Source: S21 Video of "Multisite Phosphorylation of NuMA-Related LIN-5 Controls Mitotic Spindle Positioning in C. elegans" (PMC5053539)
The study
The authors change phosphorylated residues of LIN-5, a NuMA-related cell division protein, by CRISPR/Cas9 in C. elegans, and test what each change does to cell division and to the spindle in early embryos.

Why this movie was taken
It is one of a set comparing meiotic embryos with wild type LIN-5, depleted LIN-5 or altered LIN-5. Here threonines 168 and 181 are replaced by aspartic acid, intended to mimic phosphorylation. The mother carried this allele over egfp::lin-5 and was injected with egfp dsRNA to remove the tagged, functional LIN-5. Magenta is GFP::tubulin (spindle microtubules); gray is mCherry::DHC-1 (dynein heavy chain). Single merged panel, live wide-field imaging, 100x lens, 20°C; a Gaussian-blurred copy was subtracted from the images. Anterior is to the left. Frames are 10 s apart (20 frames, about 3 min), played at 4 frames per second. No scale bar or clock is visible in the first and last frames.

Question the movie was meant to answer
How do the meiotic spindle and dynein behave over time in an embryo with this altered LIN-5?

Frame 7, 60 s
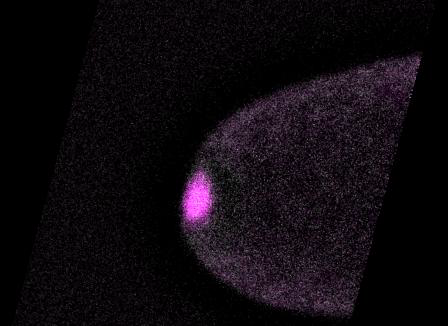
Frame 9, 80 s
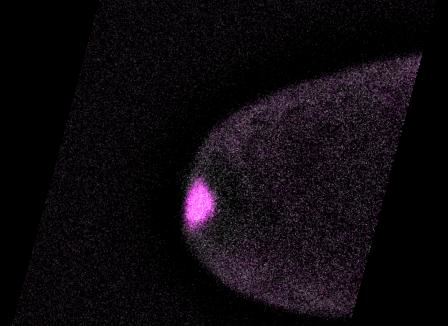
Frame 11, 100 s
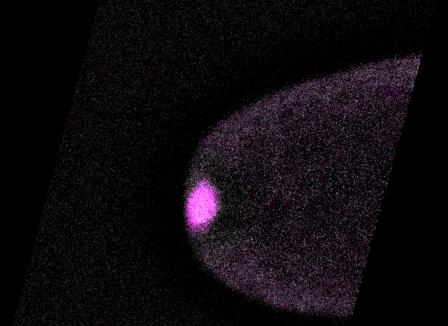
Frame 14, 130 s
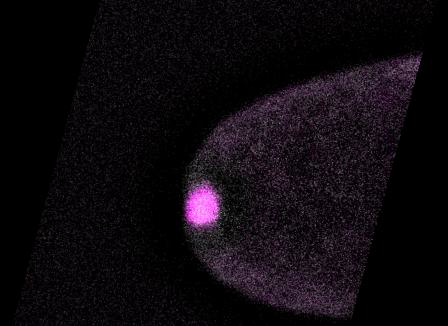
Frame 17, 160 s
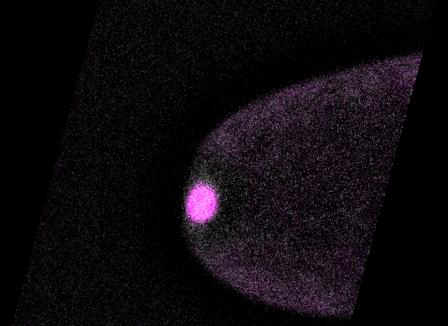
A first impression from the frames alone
Dynein loads onto the spindle body and then leaves without a handover to the poles. Frames: mCherry::DHC-1 on the spindle builds up from about 70 s, plateaus near 140 s and falls back to roughly its first-minute level by 190 s. No bright cap forms at either end. Earlier notes: the paper's wild-type embryo moves this pool to polar caps at a similar compaction, while the LIN-5-depleted embryo loses it without caps. Inference: body dynein may be a LIN-5-independent pool, and the T168D/T181D form may fail only at, or delay, the transfer to poles. This may be the result the movie was made to show; the separable body pool is the less expected part.

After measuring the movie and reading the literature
Dynein leaves mutant egg spindle without forming caps
In one worm egg carrying a phosphorylation-mimicking LIN-5, the motor dynein gathers over the meiotic spindle and then fades without forming bright caps at its two ends, as the source paper already reports for this mutant and for eggs depleted of LIN-5.

In C. elegans egg meiosis, dynein first lies diffusely on the spindle and then forms bright caps at both poles around anaphase onset, as the spindle turns. LIN-5 is needed for the caps. The first reader saw that in one T168D/T181D embryo dynein builds up on the spindle body and then leaves without caps.

First, what could not be tested: residual LIN-5 in meiosis, chromosome stage, further T168D/T181D embryos, frames after 190 s, and whether dynein molecules move from body to poles. One result also goes against the strongest reading: the body rise in the LIN-5-depleted and T168A/T181A embryos is mostly spindle enlargement, with only 13% more dynein per pixel, against 30% in this embryo and wild type.

The observation holds. Spindle dynein rises from about 70 s, stays high from 90 to 160 s and returns to its first-minute level by 190 s. The raw dynein movie agrees, with steady cytoplasm and outline sharpness. The end-to-centre index never exceeds 0.86 in 20 of 20 frames. In wild type it jumps from 0.83 to 1.52 in one frame and peaks at 1.86. At matched length, 6 of 7 wild-type frames and 0 of 6 mutant frames exceed 1.2. The ends are not inert: they brighten by a third with the body, and the index drifts from 0.54 to 0.75 as the centre fades faster, still far from a cap.

Loss without caps occurs in 3 of 3 LIN-5-compromised embryos filmed and in 0 of 1 wild type.

The interpretation is partly supported. Body dynein without LIN-5 fits the depleted embryo, but LIN-5 independence is inferred. Mere delay is unlikely: this spindle has passed the length at which wild-type caps form, and the paper counts a dynein focus in 0 of 16 such embryos. Failure only at transfer is not shown, because this embryo's body signal peaks lower than in the other three. A handover is not proven even in wild type.

The paper already says this: normal diffuse DHC-1, gradual loss, no pole accumulation, and both mutants indistinguishable from LIN-5 knockdown, with stills and counts in Fig 7B. Fig 6 shows that the mutant protein still localises in later embryos. A 2022 paper separately notes a kinetochore dynein pool in lin-5 RNAi oocytes. What is left as new is only a body time course, one embryo per genotype. The finding is real and is the result the movie was made to show.

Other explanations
1. Caps only delayed beyond 190 s (about 0.05). Needs a longer T168D/T181D record; not available. Against: wild-type caps appear at 41 px with about 16% of peak dynein lost, S21 passed both; paper 0/16.

2. Caps out of focus or end-on (about 0.03). Against: steady outline sharpness and an elongated outline in plane through most of the movie; 0/16. For: the spindle is nearly round at frame 20 and there is no z stack.

3. Bleaching, focus or processing makes the rise and fall (about 0.03). Against: unprocessed S20 agrees with steady cytoplasm.

4. The rise is mainly spindle enlargement or thickness, not loading (about 0.3 for S21, about 0.6 for S15 and S18). For: integrated dynein follows area, r = 0.85-0.99. Against in S21: per-pixel dynein +30%, per-pixel tubulin proxy -2%, but 13-28% of its spindle pixels are clipped in red at the frames tested.

5. No physical handover even in wild type; pole dynein comes from cytoplasm while body dynein leaves (about 0.4). Wild-type centre falls (113 to 82) and ends rise (93 to 125) in one 10 s step at constant total 134, which fits redistribution. The deciding test, photoconversion or bleaching, is absent.

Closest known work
PMC5053539 (source, opened): nearest. Same result, including diffuse dynein without LIN-5, gradual loss, no pole focus, and counts. Left as new: only the intensity time course, one embryo per genotype.

PMC8963883 (2022, opened): nearest other paper. C. elegans oocytes; LIN-5 targets dynein to poles (it cites van der Voet 2009), lin-5 RNAi splays poles, and degrading dynein in lin-5 RNAi oocytes removes a kinetochore population. Same: some spindle dynein persists after LIN-5 depletion. Differs: kinetochore pool, no T168/T181 alleles.

PMC9273622 (2022, opened at LIN-5 passages): dynein and regulators, including LIN-5, gather in the spindle region in the first mitosis. Differs: mitosis; passages read do not test LIN-5 dependence.

van der Voet 2009: searched for, not found in the open set, not read.

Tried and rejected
A tubulin-minus-dynein mask was dropped because bright caps removed themselves from the wild-type mask and hid the positive control. A ratio of raw S20 to deeper cytoplasm depends on distance from the egg edge; a local quadratic background replaced it. A faint rim in LIN-5-depleted frames 22-24 reaches index 0.91 at most and is not claimed as caps. The earlier idea that body loading is equally strong in all four embryos was narrowed by the per-pixel test.

